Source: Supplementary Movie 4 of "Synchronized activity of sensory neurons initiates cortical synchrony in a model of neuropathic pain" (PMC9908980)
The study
The authors image calcium in neurons of the dorsal root ganglia (DRG, which hold the cell bodies of primary sensory neurons) and in the somatosensory cortex of awake mice. They test how DRG activity relates to cortical activity and pain-like behaviour, after nerve injury or drug application.

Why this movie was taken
It belongs to a set in naive (uninjured) mice comparing rest, BzATP applied to the DRG, and ATP applied to the intact sciatic nerve. This is the ATP condition (label in frame); the matching figure uses 10 mM, but the dose is not stated for the movie. Single panel, two-photon, left lumbar 4 DRG of an awake Thy1-GCaMP6s mouse. A subset of sensory neurons express the calcium sensor GCaMP6s (grey, brighter when calcium rises); round bodies are neuron somas. 200 frames, about 0.76 s apart; the clock runs 00:00 to 02:31, read as min:s although labelled "sec". ATP was probably applied before the first frame, but this is not stated. Scale bar 50 µm.

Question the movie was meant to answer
How does calcium in individual DRG neurons behave over time with ATP on the nerve, and how do the cells compare with one another?

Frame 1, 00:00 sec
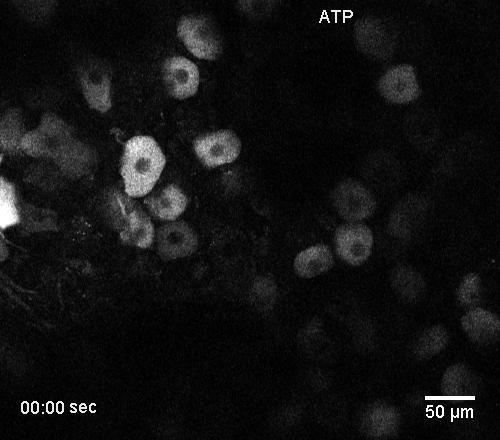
The L4 DRG holds the somas of pseudounipolar sensory neurons, each giving off one stem axon that splits into a branch to the periphery, many running in the sciatic nerve, and a branch to the spinal cord. Satellite glia wrap each soma but are unlabelled here, as are neurons lacking the sensor. Somas receive essentially no synapses, so calcium rises mainly when spikes invade from the axon, or arise in the soma, and open voltage-gated calcium channels. ATP on the nerve can probably depolarise axons carrying P2X receptors, such as P2X3; the experiment asks whether that distant stimulus reaches the somas, and in which cells.

The neurons already differ. One soma cut by the left edge is brightest, near saturation, and a large neuron nearby, roughly 45 by 60 µm, is next; a curled process at its margin is possibly its coiled initial axon. Most others are moderate or dim, and fine axons run below the edge cell. Dark nuclei show the sensor is still excluded from them, as expected in healthy neurons. The two brightest cells may hold raised calcium, but sensor expression and depth also set brightness, so one frame cannot separate activity from baseline; only changes within each cell can.

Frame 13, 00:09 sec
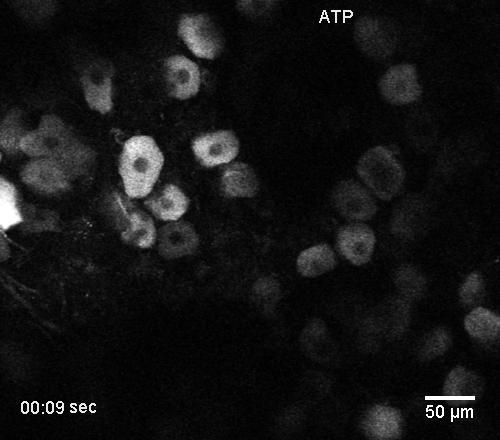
A scattered set of sensory neurons has just fired together. Before this, for about eight seconds, only one small cell left of the right-hand group flickers at about 00:01. Between 00:08 and 00:09 calcium then rises in a soma above the saturated edge cell, one beside the oval neuron and a large one in the right-hand group, each two- to threefold; the neuron at the lower edge nearly doubles, and a neuron at the right edge and a few deeper cells rise too. The rise takes under a second, as expected when a spike burst loads the soma with calcium through voltage-gated channels. The responders are not neighbours, which argues against a wave spreading from cell to cell and for shared input through their axons.

The tissue shifts by about 2 µm at this moment, but the large bright neuron and most others keep their brightness and outline, so a focus change alone is unlikely. The mouse may have moved, exciting touch or muscle afferents. The three clearest responders, roughly 35 to 50 µm across, fit that better than the mostly small P2X3 nociceptors, but ATP-driven axonal firing remains possible.

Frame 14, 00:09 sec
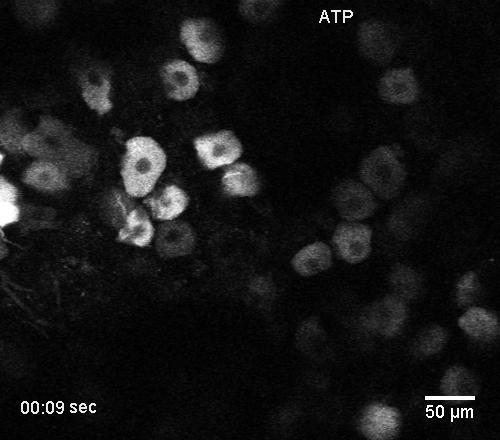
The shared volley is still growing, with more sensory neurons taking up calcium although the ganglion is also moving. The soma beside the oval neuron doubles in brightness, the one just below the large bright neuron gains about a third, the one diagonally below it more than half, and a deep neuron toward the lower right doubles from near background. The lower-edge neuron, the soma above the saturated edge cell and the oval neuron itself rise by roughly 30 to 40 percent. The large bright neuron, the dim neuron touching the two somas below it and the bright neuron at the bottom of the right-hand group hardly change, so the gains are selective, as expected if spiking continues in some axons only.

Upper neurons shift by about 2 µm, the oval neuron's outline turns angular and a thin process, perhaps an axon, stands out across the soma beside it. A small depth change may therefore exaggerate single gains, but unchanged neighbours make it a poor explanation for all of them. The large responder in the right-hand group rises only slightly here, so its main calcium entry has not come yet. A movement-evoked afferent volley and ATP-driven firing both remain possible.

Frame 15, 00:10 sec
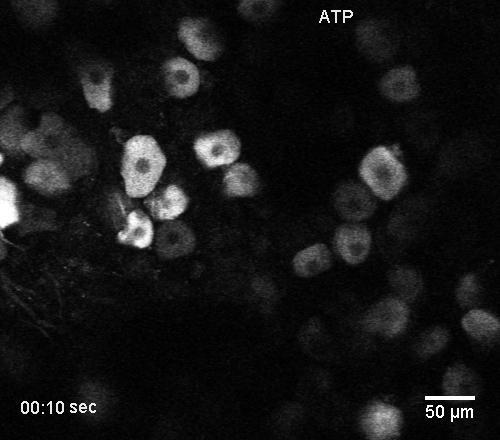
The large sensory neuron in the right-hand group now fires strongly, probably a high-frequency spike burst arriving along its axon. Its soma, about 45 by 53 µm, began to rise faintly at 00:09 with the other responders; it now brightens about threefold in under a second while its outline barely changes, so refocusing is a poor explanation. The rise fills the cytoplasm around a darker nucleus, as expected when voltage-gated channels open across the soma membrane. The dim neuron pressed against it does not respond, so there is no sign of activity spreading between these neighbours, directly or through their satellite glia.

The volley is meanwhile still building elsewhere: the soma diagonally below the large bright neuron, the lower-edge neuron and a deep neuron toward the lower right all gain, and the soma just below the large bright neuron stays bright. Only the soma beside the oval neuron dims a little, as the process across it fades.

The neurons thus share an onset but not a time course, as if each axon carried its own spike train within one volley. This responder's large size suggests a myelinated afferent, but movement and ATP both remain possible triggers.

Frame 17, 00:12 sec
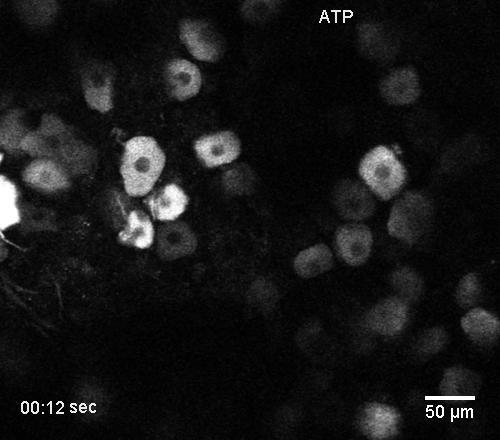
Calcium is now following a different course in each neuron. The soma touching the oval neuron, an early responder, loses most of its brightness in about 1.5 s. This suggests its burst has ended and pumps and mitochondria are clearing calcium, though its blurring nucleus means focus loss may contribute. The neuron that fired strongly a moment ago stays bright, so it probably is still spiking or took up a larger calcium load. The soma just below the large bright neuron also brightens a little further, consistent with continued entry.

A second large soma, at the lower side of that strong responder, now rises over two successive frames. Its outline sharpens too, so refocusing may add to the gain, but the dim neuron beside it hardly changes. Its delay could reflect its own axonal input. Coupling between neighbours is reported mainly after injury or inflammation; it would be a guess here, but adjacency weakens my earlier case against local spread.

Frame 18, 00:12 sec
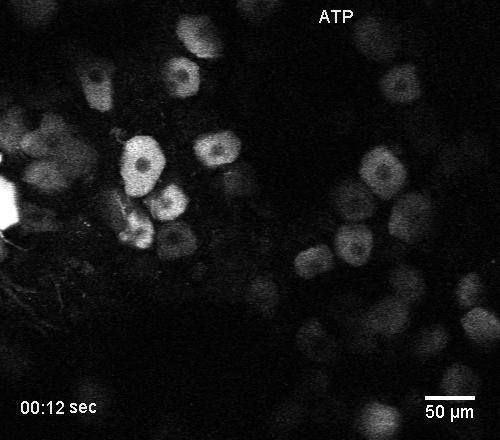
The large neuron that fired strongly two seconds ago is now recovering, so its spike burst has probably stopped. In under a second its soma loses roughly half its brightness, while its outline and dark nucleus stay clear and the dim neuron pressed against it hardly changes, which favours a real fall in calcium. Plasma-membrane pumps, Na/Ca exchange and mitochondria would do the clearing. The drop is fast for GCaMP6s in so large a soma, however, and the small process at its margin fades too, so a slight depth shift may exaggerate it.

The soma just below the large bright neuron also dims, suggesting calcium entry there has slowed or ended. The large bright neuron holds its level, so its brightness more likely reflects baseline than this activity.

The second large soma beside the strong responder neither rises further nor clearly falls. Their different time courses suggest separate spike trains, though they do not exclude weak coupling.

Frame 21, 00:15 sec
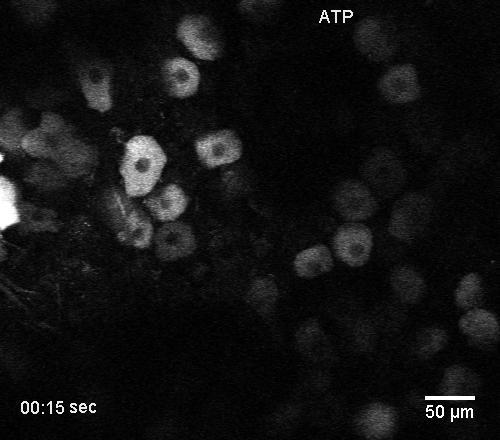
The burst of firing is over in the responding neurons, and their somas are now clearing calcium. The strong responder in the right-hand group loses about half of its remaining signal every 0.8 s, until it is dimmer than the neuron pressed against it. The second large soma beside it, the soma above the saturated edge cell and a deeper large neuron lower in that group fade too. The large bright neuron and other non-responders stay nearly constant with steady outlines, so this is a real calcium fall, and such a steady, stepwise decline makes my earlier depth-shift explanation for the strong responder's drop unnecessary.

The oval neuron settles back as well, so its gain during the volley was probably a modest calcium rise and not only refocusing. The soma diagonally below the large bright neuron returns to its level before the volley and the one just below it comes close, so the brightness they keep is mostly baseline sensor signal, with no sign of continued spiking.

The activity was therefore a brief episode, about 00:09 to 00:15, in a subset of cells. That suits a movement-evoked volley, but short ATP-driven firing remains possible, since P2X3 receptors are known to inactivate quickly.

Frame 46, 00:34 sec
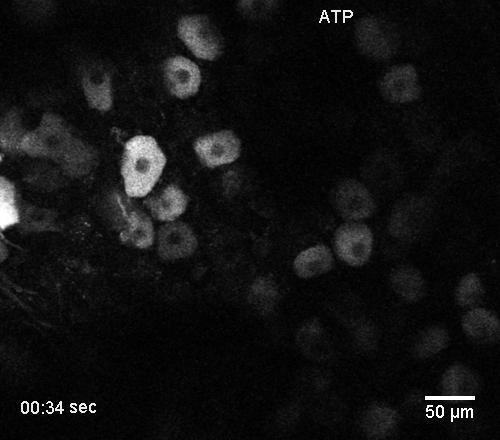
The ganglion has gone back to rest, with no second volley in about 19 seconds. The two large responders in the right-hand group fade almost into the background, and the neuron at the lower edge dims more gradually, settling by about 00:25. This slower tail fits pumps and mitochondria removing the last of the calcium load, plus the slow release of calcium by GCaMP6s.

The exception is a small cell, roughly 16 by 22 µm, left of the right-hand group. It is dark at 00:15, jumps about fivefold at 00:16, peaks at 00:17 and has faded by about 00:19, while its neighbours hold steady, so it probably fired a brief burst alone. The same cell flickered at 00:01, so it bursts repeatedly and outside the shared volley. Its size suits a small nociceptor, the class richest in P2X3, but spontaneous firing would look the same; in quiet awake mice about 14 percent of DRG neurons show spontaneous calcium transients (PMC6625980).

The soma just below the large bright neuron keeps a nearly steady level, so residual brightness there now looks more like baseline sensor signal than continued spiking.

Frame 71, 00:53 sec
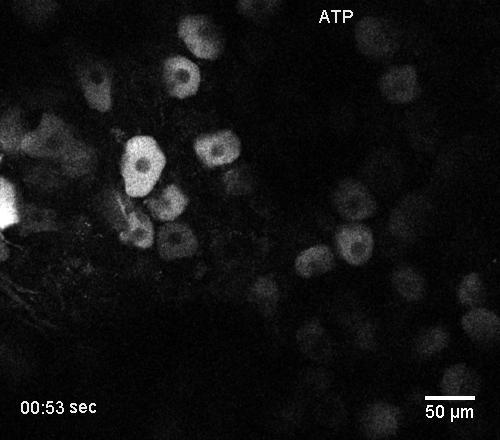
One sensory neuron fires alone while the rest of the ganglion stays quiet. The soma touching the oval neuron doubles at 00:49, dips, then rises to more than three times its resting level at 00:51 and is almost dim again by about 00:53. Two rises within 1.5 s suggest two short spike bursts along its axon. The oval neuron, the large bright neuron and the two somas below it keep their brightness and outlines, and the ganglion is nearly still, so neither refocusing nor an obvious movement explains this. The cell took part in the first volley, so it can also be driven separately.

No other soma shows a clear calcium rise. The earlier large responders in the right-hand group remain near background, and the small cell that flashed at 00:17 does not fire again.

If ATP is still on the nerve, it is not driving lasting, detectable activity in most of these cells. P2X3 desensitisation, breakdown of ATP by ectonucleotidases, or few ATP-sensitive axons among the imaged neurons could each explain this, but single spikes may raise somatic calcium too little to see. The edge cell is too near saturation to judge.

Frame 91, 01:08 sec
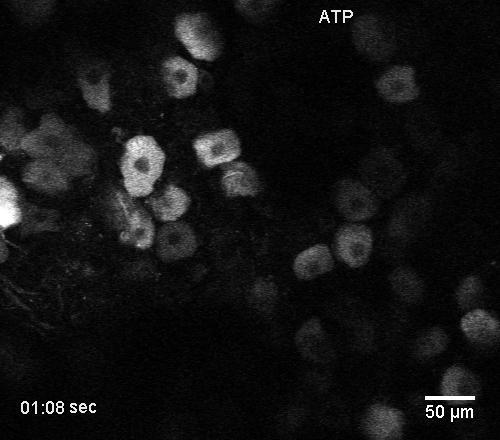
A second volley has just reached the ganglion, recruiting several of the same sensory neurons about a minute after the first. Before it, only the small cell left of the right-hand group fires a weak burst, at about 01:03. By 01:08 calcium has risen within a single frame in the soma touching the oval neuron, the one above the saturated edge cell and the neuron at the lower edge, with smaller gains in two neurons toward the lower right. The large bright neuron and the dim cell below it do not brighten, so sensor signal has not risen everywhere. The strong responder of the first episode is at most faintly visible.

The mouse has probably moved again: upper neurons shift by about 2 µm, outlines turn jagged and the thin process reappears across its soma. A faint deep soma also emerges just below the diagonal cell of the group under the large bright neuron, beside an unchanged neighbour. The pairing with motion fits movement-sensitive afferents, although ATP could provoke the movement itself. A repeated depth shift could also reveal the same cells, so signal outlasting the motion is the key test.

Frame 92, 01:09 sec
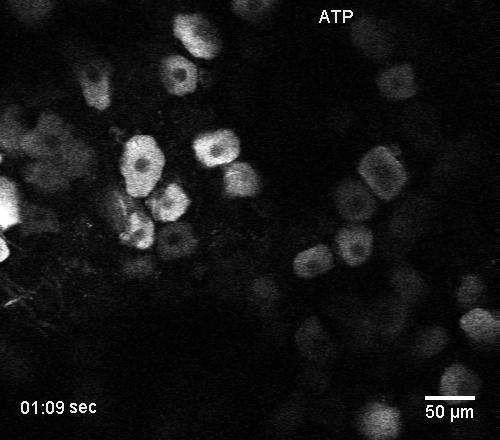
The second volley is spreading to more sensory neurons, much as the first did. The strong responder of the right-hand group rises severalfold from near background, about a second after the earliest cells; its steep rise at 00:10 also came after theirs, although a faint rise then began with them. The dim neuron pressed against it again stays dim. The soma just below the large bright neuron also climbs again, as do the one diagonally below it and the oval neuron, while the dim cell touching the first two does not. This repeated, selective recruitment suggests a similar set of inputs, perhaps phases of one movement exciting different afferents; a repeated depth shift is less likely to brighten cells so selectively.

A soma at the left edge, just below the saturated cell, goes from dim to near saturation in under a second, suggesting an intense burst in a cell that was silent in the first volley. A short axon segment nearby brightens too, from calcium entry or from moving into focus.

The soma above the saturated cell is already dimming, so its first burst was brief. The soma touching the oval neuron brightens further, and the process across it is still visible.

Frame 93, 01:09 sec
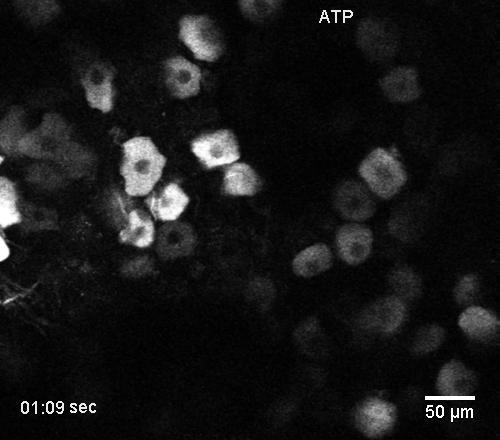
Calcium is still entering most responders. Over this sub-second step the soma just below the large bright neuron and the soma touching the oval neuron each gain about a third, the diagonal one somewhat less, and the strong responder of the right-hand group nearly doubles, while the dim cells beside them hold their level. A deeper neuron toward the lower right doubles from near background, as it did in the first volley, so it is a repeat recruit and not a cell newly brought into focus. The soma just below the saturated edge cell stays near saturation. Such contrasts between touching neighbours favour continued spiking in particular axons.

The oval neuron brightens too, as it did more modestly in the first episode, so it is probably a weak, regular responder. Its outline turns angular, so motion may add to its gain, but the process across the soma touching it becomes less distinct as that soma brightens, which is not what refocusing on the process would give. The lengthened axon segment near the left edge may be refocusing.

Movement and recruitment again coincide, without showing which came first or whether ATP provoked either.

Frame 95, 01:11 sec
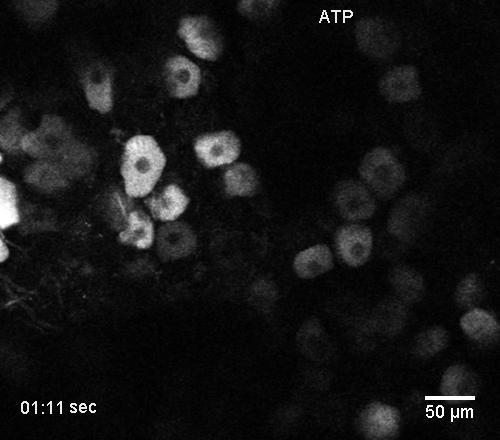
The second volley is ending, and most recruited neurons are beginning to clear their calcium. The strong responder in the right-hand group is still bright at 01:10, then loses roughly half its brightness within a second, while the neuron pressed against it barely changes. The soma just below the large bright neuron and the one at the left edge dim too, as do the soma touching the oval neuron and the deeper neuron toward the lower right, so entry has probably slowed or stopped in several cells at once. The soma diagonally below the large neuron falls less. The soma above the saturated edge cell, which had dimmed, briefly rises again at 01:10 before falling, so it probably fired a second burst.

The second large soma beside the strong responder rises only at 01:10, by about half, and starts to fall in the next frame. It also lagged in the first episode, which fits a later input of its own, though weak local coupling remains possible.

The oval neuron falls along with the other responders while non-responders stay level, so its rise was probably calcium too, with motion adding little. A brief volley still fits better than sustained ATP drive.

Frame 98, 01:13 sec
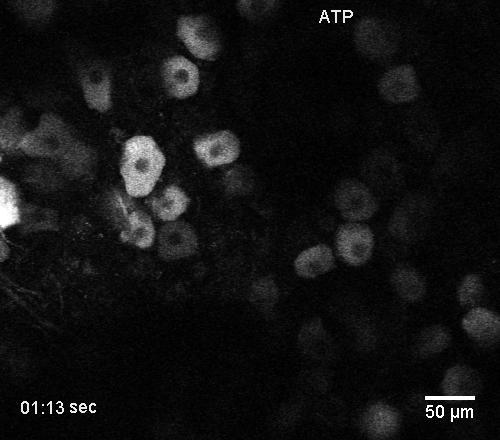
The second volley has ended, and the recruited neurons are clearing their calcium largely in parallel, so little new spiking is likely in them. Over about two seconds, the strong responder in the right-hand group sinks almost to background, again dimmer than the neuron pressed against it. The soma above the saturated edge cell fades too, and the soma just below that cell drops from near saturation to dim. It loses nearly half of its remaining signal per frame, about the rate seen in other cells, so the fall probably reflects calcium clearance and not motion.

The soma touching the oval neuron also loses most of its brightness and the oval neuron returns to its level before the volley, while the large bright neuron and other non-responders stay nearly steady.

The two somas below the large bright neuron dim to within about 10 percent of their own level before the volley, as after the first one, so their remaining brightness is mostly high baseline signal. A neuron at the right edge stays well above its level before the volley, so its calcium clears more slowly or it keeps firing. This repeated rapid recovery suits brief afferent bursts, though repeated short ATP-triggered firing is not excluded.

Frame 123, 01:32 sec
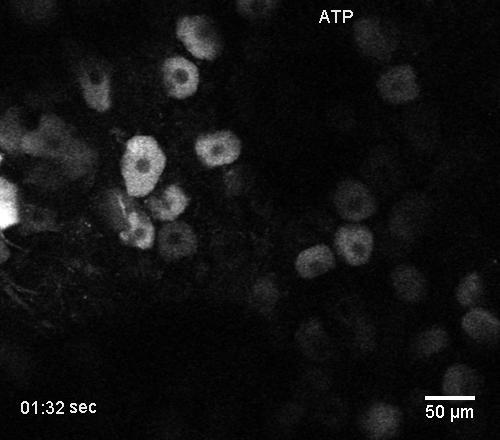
The ganglion has returned to rest after the second volley, and for about 19 seconds no shared activity follows. The small cell left of the right-hand group fires one weak burst alone at about 01:24, doubling and fading within a few seconds while its neighbours hold steady, so its solitary bursts recur whether or not the other cells are active. Otherwise there is slow clearance: the soma touching the oval neuron fades until little but the process crossing it stands out, and the neuron at the lower edge dims gradually, much as it did after the first volley. A neuron at the right edge holds a raised plateau until about 01:22 and then drops within about three seconds; prolonged low-rate firing that stops could do this, or a slight focus change.

The strong responder stays near background, while the two somas below the large bright neuron hold their moderate level. That plateau after both volleys strengthens the case for high baseline sensor signal, although steady low-rate firing could also sustain it.

Shared firing has thus twice stopped while the tissue was nearly still. This fits movement-linked afferent firing better than continuous ATP drive, but intermittent ATP-evoked bursts remain possible.

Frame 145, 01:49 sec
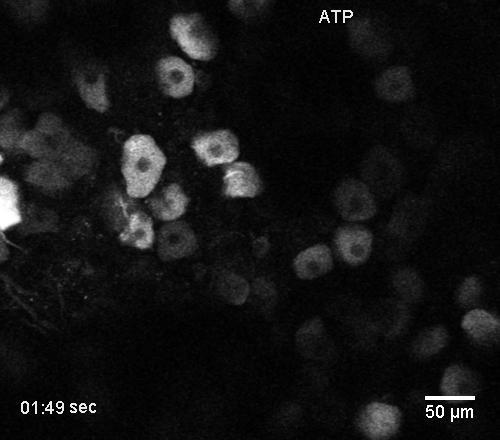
A third volley has just reached the ganglion, about 40 s after the second began, and this time some neurons lead. The neurons at the lower and right edges begin to climb at about 01:47 to 01:48, before the others; by 01:49 calcium has also jumped about fivefold in the soma touching the oval neuron and doubled in the lower lobe of the cluster above the saturated edge cell. These largely match the early responders at 01:08. The strong responder of the right-hand group is again only faintly brighter, and the somas below the large bright neuron have hardly risen.

The small cell left of the right-hand group flashes at 01:48, probably another of its own brief bursts. A dim soma appears below and to its left at 01:49, either briefly active or only refocused, because upper neurons shift by almost 6 µm in that frame.

The repeated pairing of movement with the same cells favours movement-sensitive afferents, although the lower-edge neuron starts to rise a second or more before the largest shift. The unequal gaps, about 60 then 40 s, argue against a fixed rhythm, and ATP could still provoke the movements.

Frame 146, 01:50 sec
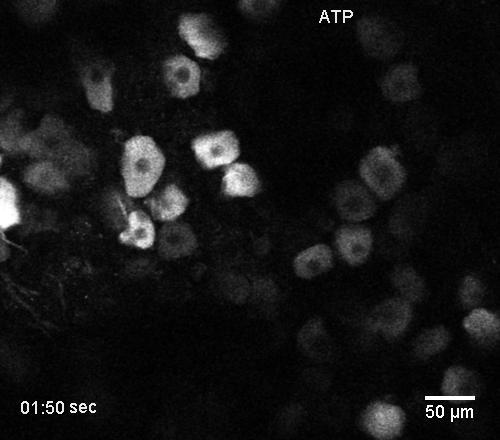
The third volley is now reaching its later responders, and the strong responder of the right-hand group again rises steeply about a second after the soma touching the oval neuron. Its soma climbs more than threefold from near background and its nucleus and marginal process become clear, while the dim neuron pressed against it stays dim. The deeper neuron toward the lower right rises too, and the lower lobe of the cluster above the saturated edge cell gains further. In every volley this cell shows a faint rise first and its steep rise a frame or two later, which suggests that it receives a similar sequence of inputs each time, perhaps successive phases of one movement.

The two somas below the large bright neuron also brighten, each by about a third, without the dim cell touching them. The soma just below the saturated cell, intense at 01:09, has not joined, so recruitment is not identical.

The oval neuron and its partner brighten, as in both earlier volleys. Upper neurons swing back by about 6 µm and the faint central cells fade, so refocusing may add to some gains. ATP could still provoke the movement.

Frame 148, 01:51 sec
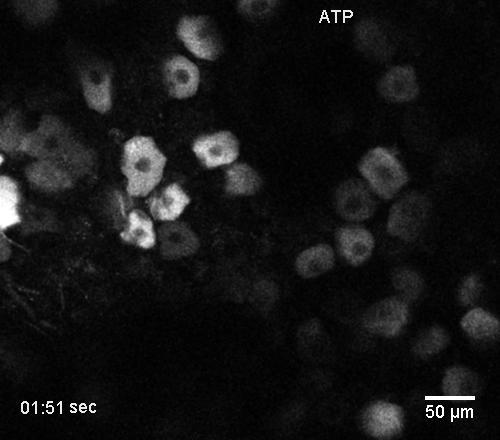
The third volley is moving on to its last recruit while an early responder drops out. The second large soma beside the strong responder rises from near background to a clear outline with a dark nucleus within a single frame, about 2.3 s after the strong responder's first faint rise, the same interval as in both earlier volleys. The dim neuron pressed against the strong responder again stays dim. A delay repeated three times fits a later axonal input of its own, although weak local coupling could also produce a fixed delay.

The strong responder brightens a little more, and the soma just below the large bright neuron reaches its highest level of this volley while the dim cell touching it does not change, so spiking probably continued there. The soma touching the oval neuron instead loses about half its brightness in under a second. The oval neuron dims only slightly. The burst has probably ended: this soma fell at a similar rate after the second volley and goes on from a clear peak, so rapid calcium clearance explains the drop without focus loss, even though the large bright neuron's outline turns angular.

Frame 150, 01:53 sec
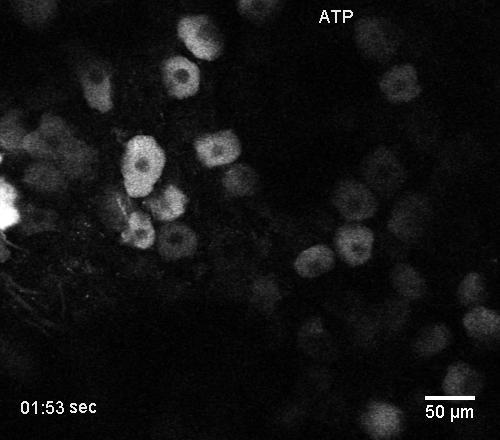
The third volley is ending, and the recruited neurons are clearing calcium together. The strong responder in the right-hand group drops sharply within the first second and sinks almost to background by 01:53. It is again dimmer than the neuron pressed against it, which holds its level with a clear nucleus, so focus loss alone is unlikely. The deeper neuron toward the lower right fades on the same course, and the second large soma beside the strong responder dims too, its response brief this time.

The soma diagonally below the large bright neuron is back at its level before the volley and the one just below it nearly so, so the spiking I inferred there has slowed or stopped, leaving high baseline sensor signal. The oval neuron and its partner also dim.

The tissue has not fully settled: neurons at the right edge still shift by about 2 µm. Calcium is therefore falling while some motion continues, so the decline is not merely tissue returning to focus. Three volleys have now collapsed within seconds. That suits brief afferent bursts, movement-linked or triggered by ATP, better than sustained ATP drive.

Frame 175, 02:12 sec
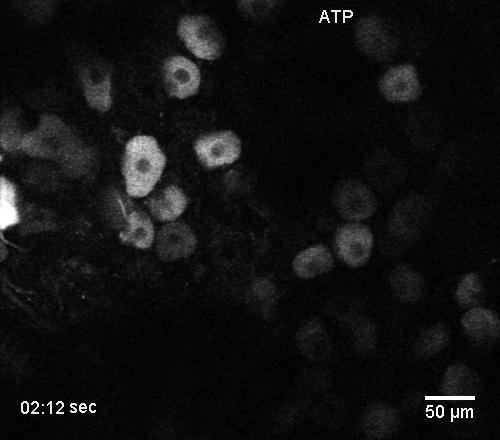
One sensory neuron fires alone within about a second of the third volley's collapse. The soma touching the oval neuron, dim at 01:54, brightens more than fourfold by 01:55, falls, rises again at 01:57 and then fades until little but the process crossing it remains. The oval neuron and the large bright cell barely change, so refocusing is a poor explanation; two short spike bursts fit better. Upper neurons shift by about 3 µm just before the first rise, so a movement may have triggered it, as could spontaneous firing or ATP on its axon. It also fired alone at 00:49 to 00:51, when the tissue was nearly still, which weakens a strict movement account.

A neuron to the upper right behaves quite differently. Over about eight seconds from 01:51 it becomes nearly twice as bright, then holds that level to 02:12, while its outline keeps the same size and its neighbour changes little. A sustained calcium rise, perhaps from steady firing, fits better than a depth shift, although it was also fairly bright at the start of the movie.

The strong responder and its lagging neighbour do not join, and the lower-edge neuron keeps clearing calcium slowly. No other shared activity follows.

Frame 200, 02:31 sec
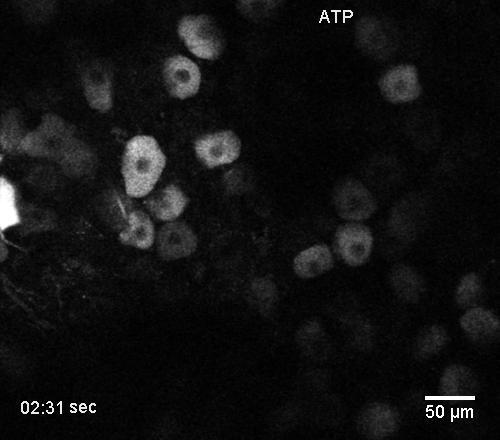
Two sensory neurons fire alone, and no shared volley follows to the end of the movie. The small cell left of the right-hand group brightens about fourfold at 02:18 to 02:19 and fades over the next second or two, one more of its repeated solitary bursts. At 02:28 the soma touching the oval neuron, a main recruit of all three volleys, more than doubles and is nearly faint again by 02:29. Neighbours of both cells keep their brightness, outlines and nuclei and the tissue is nearly still, so refocusing is unlikely; short spike bursts followed by quick calcium clearance fit.

The upper-right neuron that brightened after the third volley stays bright, gaining a little more before dipping at the end, so one cell does carry a sustained signal. The strong responder, its lagging neighbour and the lower-edge neuron remain at rest.

With ATP, these neurons therefore show brief shared volleys, with movement, plus solitary bursts in two cells, and many cells never clearly respond. Lasting ATP drive looks unlikely for most of them. Movement and ATP could each explain the volleys, and only comparison with rest can show which events are added.

